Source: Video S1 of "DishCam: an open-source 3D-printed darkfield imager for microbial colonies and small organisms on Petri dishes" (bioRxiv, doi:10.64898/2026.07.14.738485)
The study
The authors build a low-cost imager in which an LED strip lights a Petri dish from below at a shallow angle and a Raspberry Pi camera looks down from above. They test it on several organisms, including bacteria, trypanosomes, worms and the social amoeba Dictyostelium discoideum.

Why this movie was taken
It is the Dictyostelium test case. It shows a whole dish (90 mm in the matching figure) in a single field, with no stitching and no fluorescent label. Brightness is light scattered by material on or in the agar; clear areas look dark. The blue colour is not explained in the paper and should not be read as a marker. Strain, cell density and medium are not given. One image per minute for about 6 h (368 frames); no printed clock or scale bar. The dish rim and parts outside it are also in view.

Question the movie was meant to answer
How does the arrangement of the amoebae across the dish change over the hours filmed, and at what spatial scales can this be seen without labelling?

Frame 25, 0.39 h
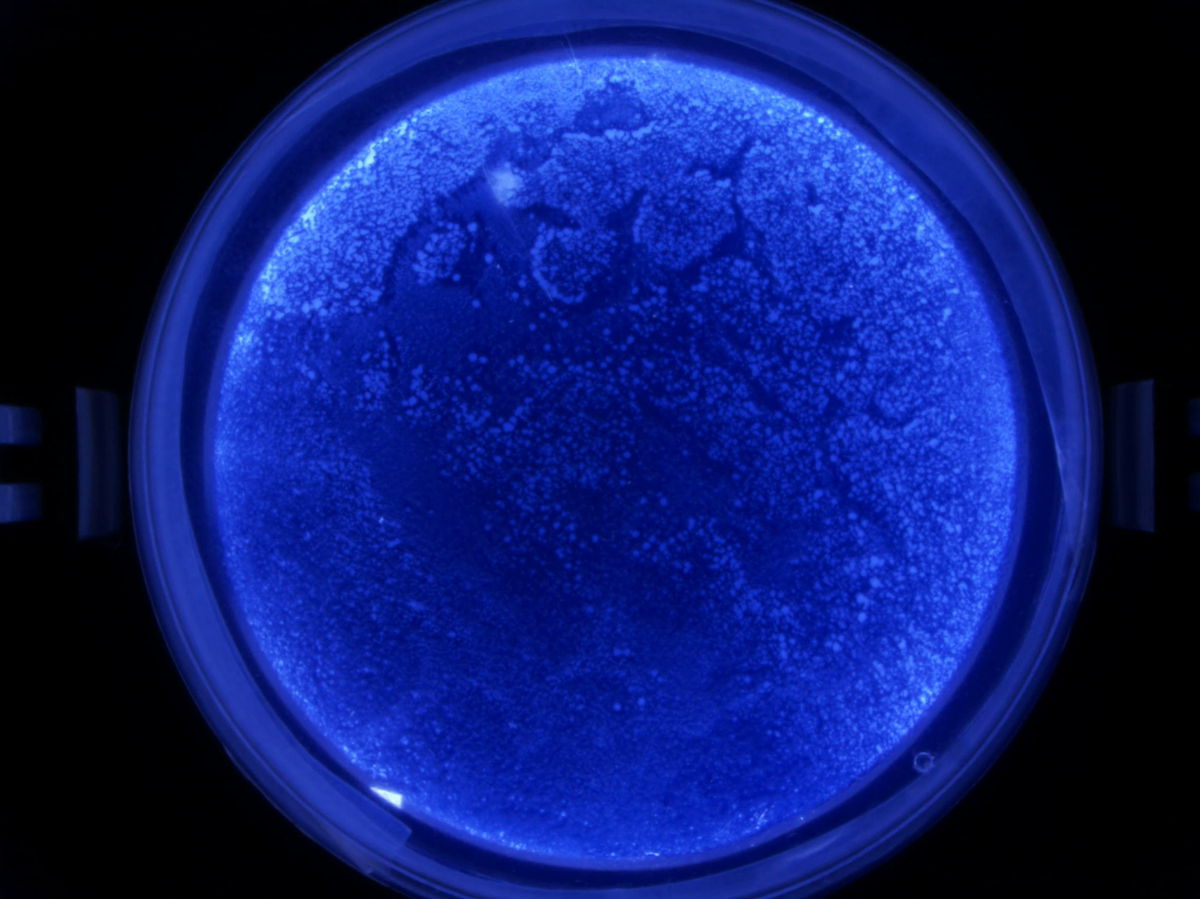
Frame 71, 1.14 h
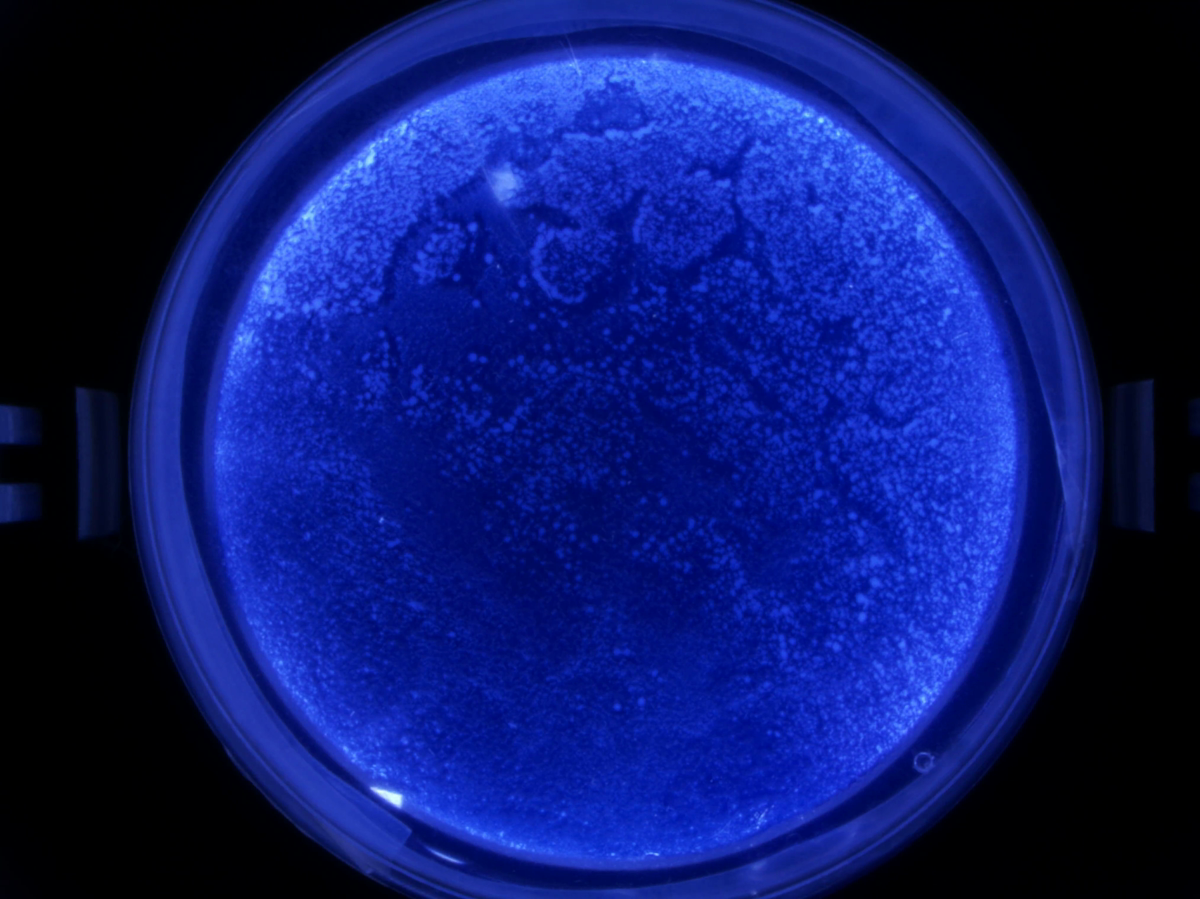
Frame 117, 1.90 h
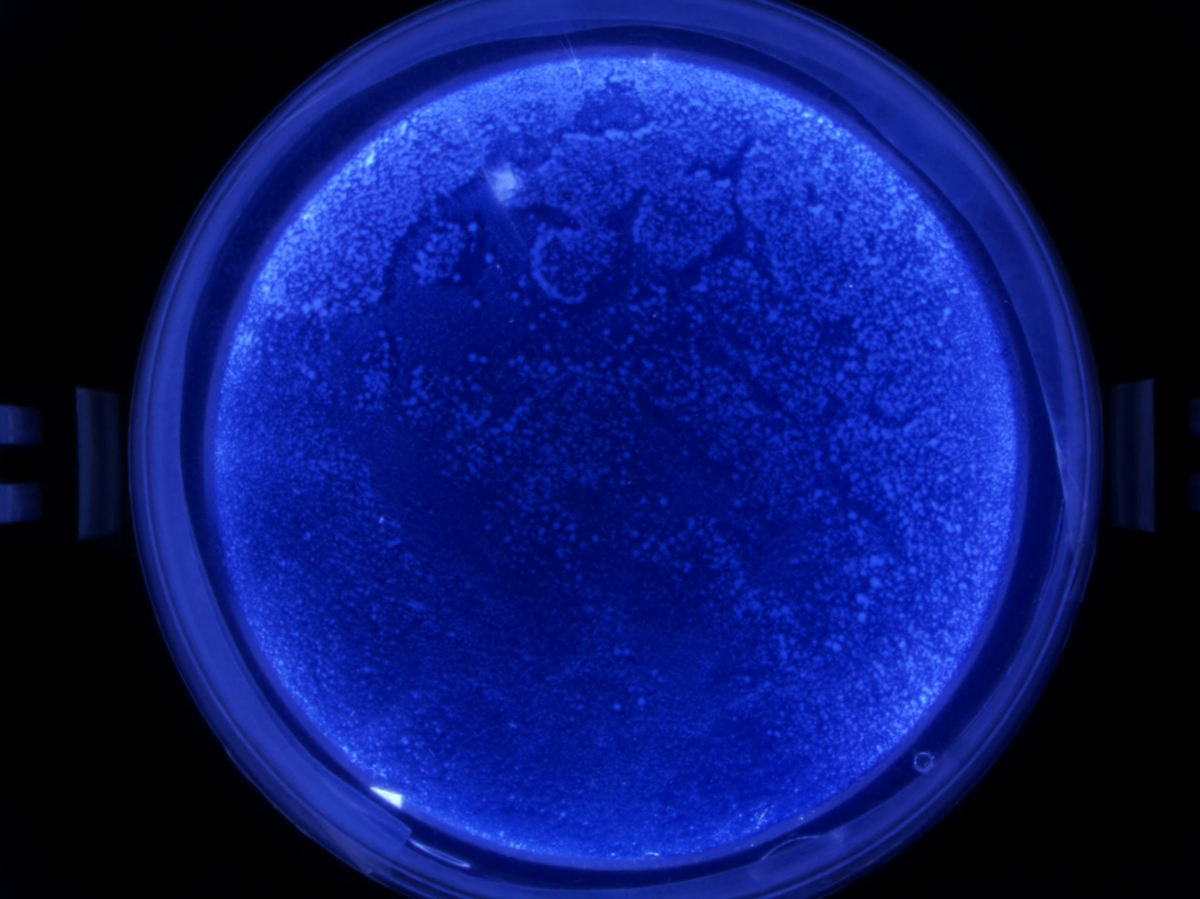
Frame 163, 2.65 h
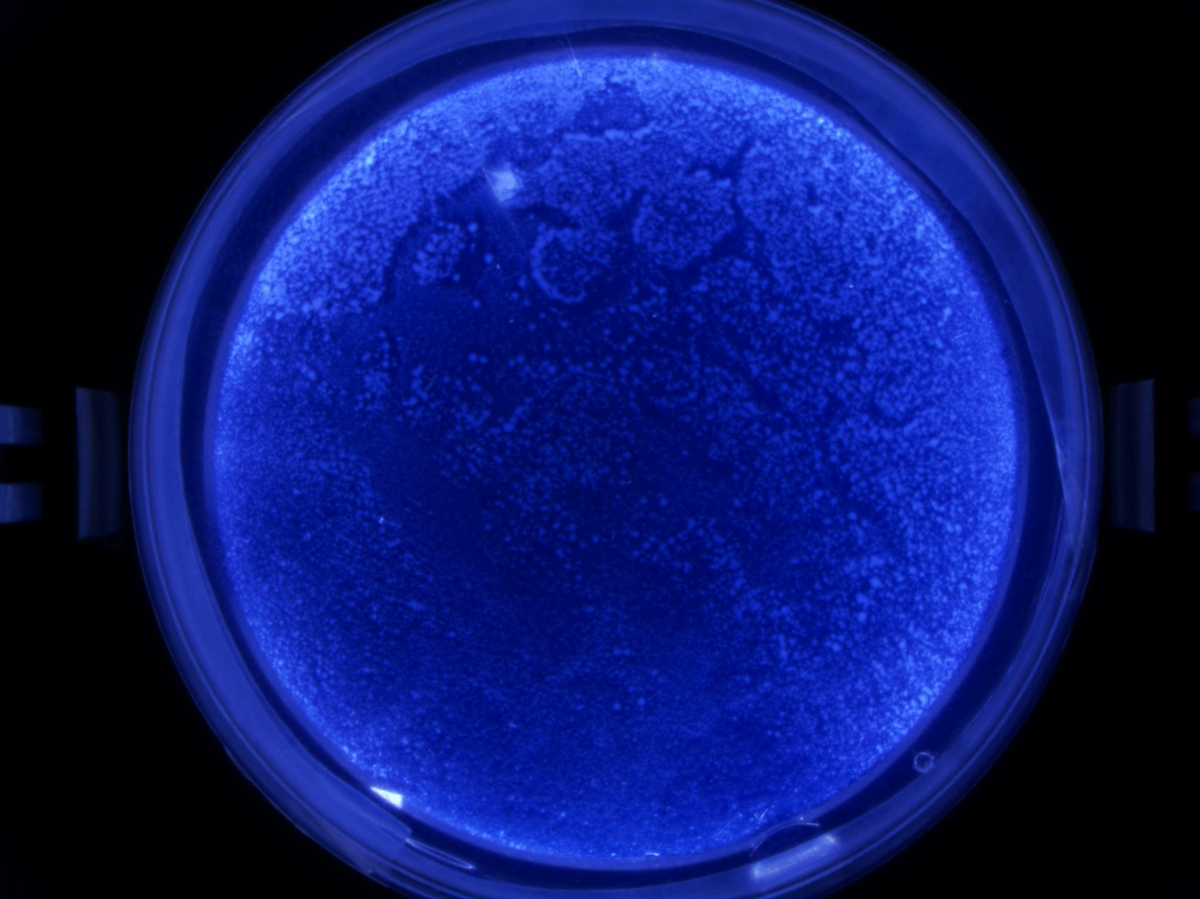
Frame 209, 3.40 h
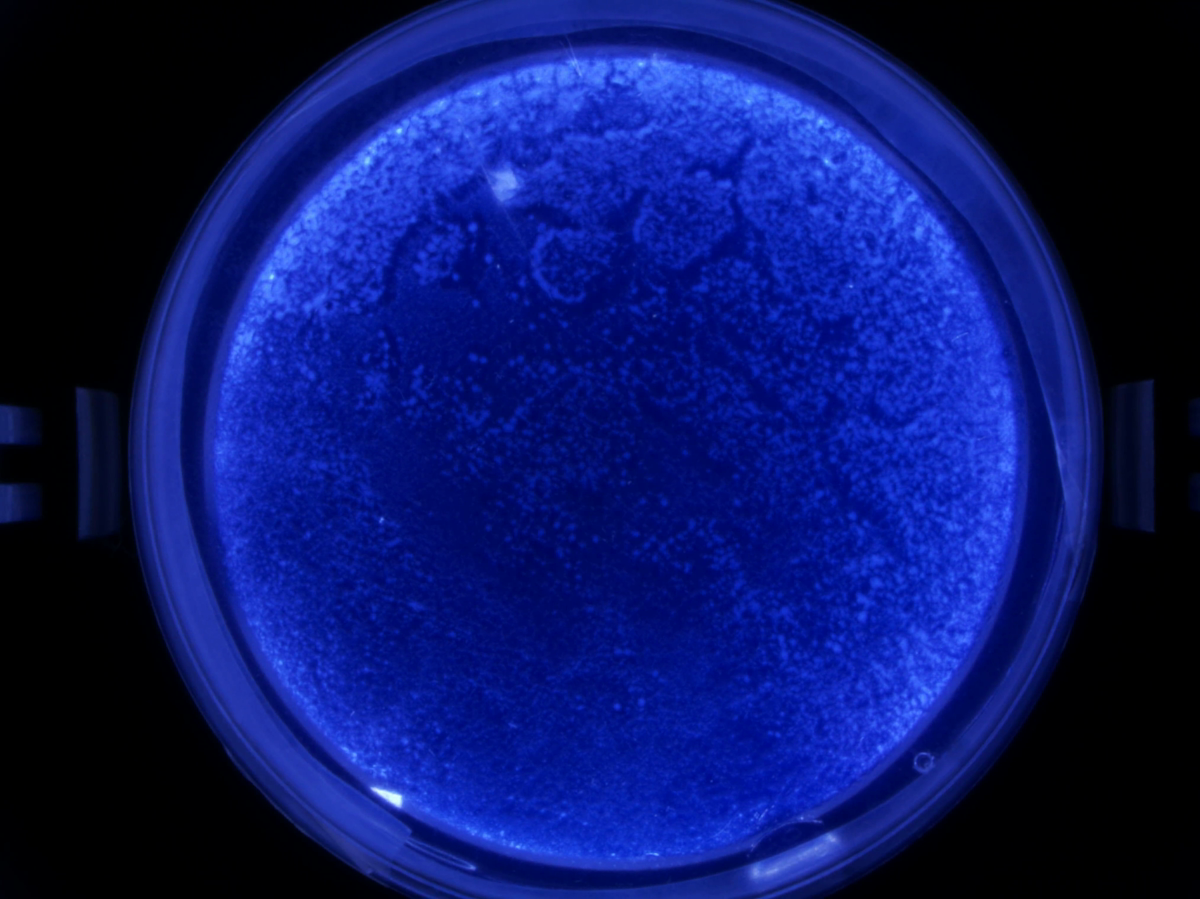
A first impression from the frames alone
Unlabelled travelling bands whose interval nearly halves before any gathering is visible. Seen by differencing successive minutes (notes): faint bands start at about 1.0 to 1.1 h, travel at about 0.5 mm per minute and change brightness by about half a per cent or less. Their interval falls from about 13 to 7 to 7.5 minutes by 3.0 h, when the first gaps open. The background mentions no waves and single frames do not show them. Established: Dictyostelium light-scattering waves follow cAMP relay and their period falls during development. Inference: the movie holds a whole-dish record of signalling maturing before aggregation, recoverable with this cheap imager.

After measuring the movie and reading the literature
Faint amoeba signalling waves speed up before gathering
In one dish of social amoebae, faint ripples of scattered light start after about one hour and recur faster and faster, from about every 13 minutes to every 7, before the cells visibly gather; this matches the long-known maturing of their chemical signalling, and the paper's own figure already shows the ripples.

What cannot be tested comes first. No cAMP reporter, relay block, cell-free dish or second Dictyostelium dish exists among the paper's movies, so the molecule behind these waves is inferred, from one dish.

Starving Dictyostelium amoebae relay pulses of cAMP, and the shape change each pulse causes alters how the layer scatters light. The first reader claimed that this movie hides such waves and that they quicken before gathering. The observation holds.

The dish is quiet until about 1 h. An oscillation of about 0.3-0.5% of brightness then rises from the noise, strongest near the upper and right rim. In the upper rim its period falls from about 13 min to 7.1-7.5 min by frames 160-220. Block by block, 65 of 65 outer blocks with a clear rhythm at both frames 90 and 190 show the fall, as do 28 of 34 inner ones by the same limits. Half of all blocks (98 of 197) were too weak to judge. On the wall, 1 of 75 blocks shows it. Kymographs show waves leaving sources and colliding, at about 0.3-0.5 mm/min by an estimator checked on synthetic waves. Texture is almost unchanged to frame 180 (correlation 0.991); gaps and bright points are plain by frames 210-225. So most of the quickening precedes visible gathering.

Wave-leading places are related to later aggregates, but modestly. In frames 175-200, 88 of 170 aggregate spots lie in the top quartile of phase lead (z = 11.1 with early brightness and radius removed). An earlier link fails a control: in frames 100-125, spots already bright at frame 60 score as well (89 of 219 against 70 of 170). I therefore do not claim early prediction. Nor could I tell spirals from targets, or local maturation from takeover by faster sources. Slow warming may contribute.

None of this is a surprise. Fig. 5G-H shows a one-minute difference of what appears to be this dish, and the text says the raw photos hide the pulses. The passages read give no onset, period or speed. The nearest paper, PMC6478855, states that light-scattering waves fall in period from about 8 to 2-3 min during aggregation. PMC10027319 ties rising wave frequency to the onset of aggregation using a reporter. PMC4938087 used optical-density waves as a surrogate for cAMP.

What is left is a measurement: one dish's period curve, 13 to 7 min, recovered from compressed video by a cheap imager. A caffeine-treated dish and a cell-free dish at recorded temperature would be the next test.

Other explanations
1. Lamp, camera or video coding: less than 1%. Against: 1 of 75 wall blocks, separate fixed 4-frame line, travelling pattern.
2. Condensation or drying ripples: about 1%. Against: haze clears by about 0.3 h in the supplied frames and the dish is quiet until about 1 h.
3. Warming of the dish as the sole cause of quickening: about 4%; a partial share cannot be excluded because temperature is not given with the movie. For: the period shortens from 5 to 2.5 min on a 21 to 28 C shift (PMC6478855). Against (inference): a dish should equilibrate sooner, and the fall lasts about 2 h.
4. Shape oscillation without relay: about 2%. Against: chevrons and collisions.
5. Faster sources taking over slower ones, rather than every place maturing: compatible with relay, not separated here. PMC4938087 shows such takeover.
6. Spiral or target sources: not resolved by me; my singularity test failed against noise. The authors call the fronts in Fig. 5H spirals.

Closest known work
Nearest: PMC6478855 (passages read). Aggregation waves were first detected as light-scattering waves, and their period falls from about 8 to 2-3 min during aggregation. Same: label-free waves, falling period. Differs: here 13 to 7 min, earlier, whole dish.
PMC10027319 (passages read): cAMP reporter; waves grow more frequent, slower and thinner, and aggregation begins as frequency rises. Same: rising frequency. Differs: reporter used, wave circulation measured; I see no clear slowing.
PMC4938087 (passages read): optical-density waves as a surrogate for cAMP, collisions, takeover by the faster region.
PMC6408547 (passages read): model in which denser areas become wave centres.
PMC2699541 (abstract opening only): spiral locations predicted from developmental state.
Brimson et al. 2025, cited by the source for the pulsing, was not found and not read.
Left as new: only the numbers for this dish.

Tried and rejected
Went against my reading: (a) my earlier idea that source sites mark aggregates by 1.6-2.1 h. In frames 100-125, 70 of 170 later aggregates lie in the top quartile, but so do 89 of 219 spots already bright at frame 60, whose z was also positive (2.4 for 100-125 and 2.1 for 125-150); withdrawn. Frames 75-100 gave z = 1.2, not significant. The match becomes specific from frames 150-175 (84 of 170 against 73 of 219), about when texture starts to change, so it is not strong advance prediction. (b) 98 of 197 blocks lacked a clear peak at both times and 11 of 75 wall blocks passed the peak test. (c) The autocorrelation trough that suggested shrinking wavelength is only 1-2% deep and unreliable on synthetics. (d) Phase-gradient speed of 1.0-1.2 mm/min reads high on synthetics; the kymograph estimator was kept because it recovered synthetic speeds. (e) Singularity test for spirals: noise gave at least as many long-lived singularities. (f) Simple band-pass frames at 62-70 showed no bands. (g) Longer periods after frame 252 not trusted because of rearrangement and jumps.

